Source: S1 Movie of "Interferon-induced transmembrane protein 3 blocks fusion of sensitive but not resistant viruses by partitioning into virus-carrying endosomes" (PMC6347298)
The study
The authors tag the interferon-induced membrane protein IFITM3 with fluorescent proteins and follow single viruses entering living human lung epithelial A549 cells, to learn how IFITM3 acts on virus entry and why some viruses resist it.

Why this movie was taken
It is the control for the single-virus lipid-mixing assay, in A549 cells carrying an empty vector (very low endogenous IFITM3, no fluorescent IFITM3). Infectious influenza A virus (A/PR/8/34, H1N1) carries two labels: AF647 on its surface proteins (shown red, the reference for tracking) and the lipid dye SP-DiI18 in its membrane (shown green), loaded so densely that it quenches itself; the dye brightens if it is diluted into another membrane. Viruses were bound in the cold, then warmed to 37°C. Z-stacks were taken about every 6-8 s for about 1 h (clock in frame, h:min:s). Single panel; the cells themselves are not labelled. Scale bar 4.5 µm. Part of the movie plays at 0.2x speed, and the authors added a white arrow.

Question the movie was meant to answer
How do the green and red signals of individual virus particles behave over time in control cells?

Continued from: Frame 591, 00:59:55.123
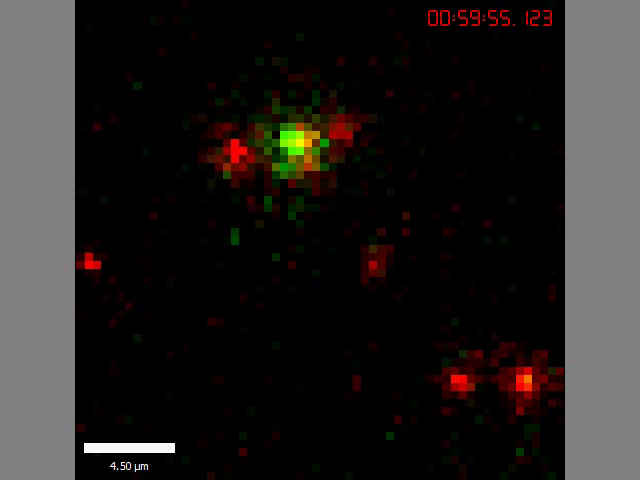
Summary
Influenza enters A549 cells by endocytosis. From other work, endosome acidification refolds haemagglutinin, which merges the viral and endosomal membranes. SP-DiI18 brightens when lipid mixing dilutes it, while AF647 marks viral surface protein.

At 0:01, the particles are AF647-dominated, and only the one that later mixes lipids carries a faint DiI signal. The cell then probably moves them by motors on microtubules, in bursts, pauses and reversals. The two-label virus can be followed with only brief gaps. Its DiI rises slowly, two- to threefold by 15 min and about fourfold by 17 min, while its AF647 falls by half. From 22:12 the DiI climbs steeply, more than tripling by about 26 min, then stays roughly level to 59:55. That sustained change indicates lipid mixing, probably with an endosomal membrane.

The DiI-bright compartment keeps moving, often at 0.2-0.4 µm/s during runs of up to 8 µm (53:31-54:01), while its weak AF647 core flickers around a steady level. Neighbours repeatedly touch it (33:13, 59:55) without clear dye transfer. No other virus shows sustained brightening, although a second two-label virus appears briefly at the field edge (39:01-39:31).

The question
The movie answers the question for one virus. It goes from AF647-dominated to strongly DiI-bright in two phases: a gradual rise before 22 min, then a steep one from 22:12 to about 26 min. The signal then persists for over half an hour without decay. AF647 dims over the first 20 min but stays with the DiI. Most other particles move yet show almost no DiI (24:37, 45:42, 59:55).

So lipid mixing can occur with little IFITM3, slowly at first and over minutes rather than at once. One chosen event gives no rate: in earlier work with a similar dye, only about 2% of cell-bound viruses mixed lipids in A549 cells, and slow dequenching was typical (PMC3974867). The silent neighbours may also carry too little dye to report. The dye cannot separate hemifusion from full fusion. Another movie of this study shows a virus in IFITM3-expressing cells brightening in the same way, so lipid mixing alone does not reveal IFITM3's block.

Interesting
1. The DiI stays in one compact spot without decay. Dye in an endosome's limiting membrane should be removed by membrane traffic, so the same lack of decay in earlier work suggested fusion with vesicles inside the endosome (PMC3974867). Alternatively, this compartment exchanges little membrane. I am confident of the retention, but not its cause. Rab5, Rab7 or LAMP1 labels, electron microscopy of the same spot and DiI photobleaching recovery could test it.

2. Virus-carrying compartments repeatedly meet the DiI-bright one and part without lasting dye gain. They may dock briefly, or simply cross at different depths. Confidence in the lack of clear transfer is moderate; true contact is uncertain. Faster, higher-resolution 3D imaging with endosome membrane labels would help.

3. Viruses in the same field differ: some travel far without DiI brightening, so transport alone seems insufficient. They may differ in dye load, endosomal pH, haemagglutinin activation or infectivity, or may not have been internalised. Confidence is moderate, because particles come and go. Releasing the dye with detergent at the end, a pH-sensitive viral label, a surface-accessibility test and a viral-content release marker could separate these possibilities.

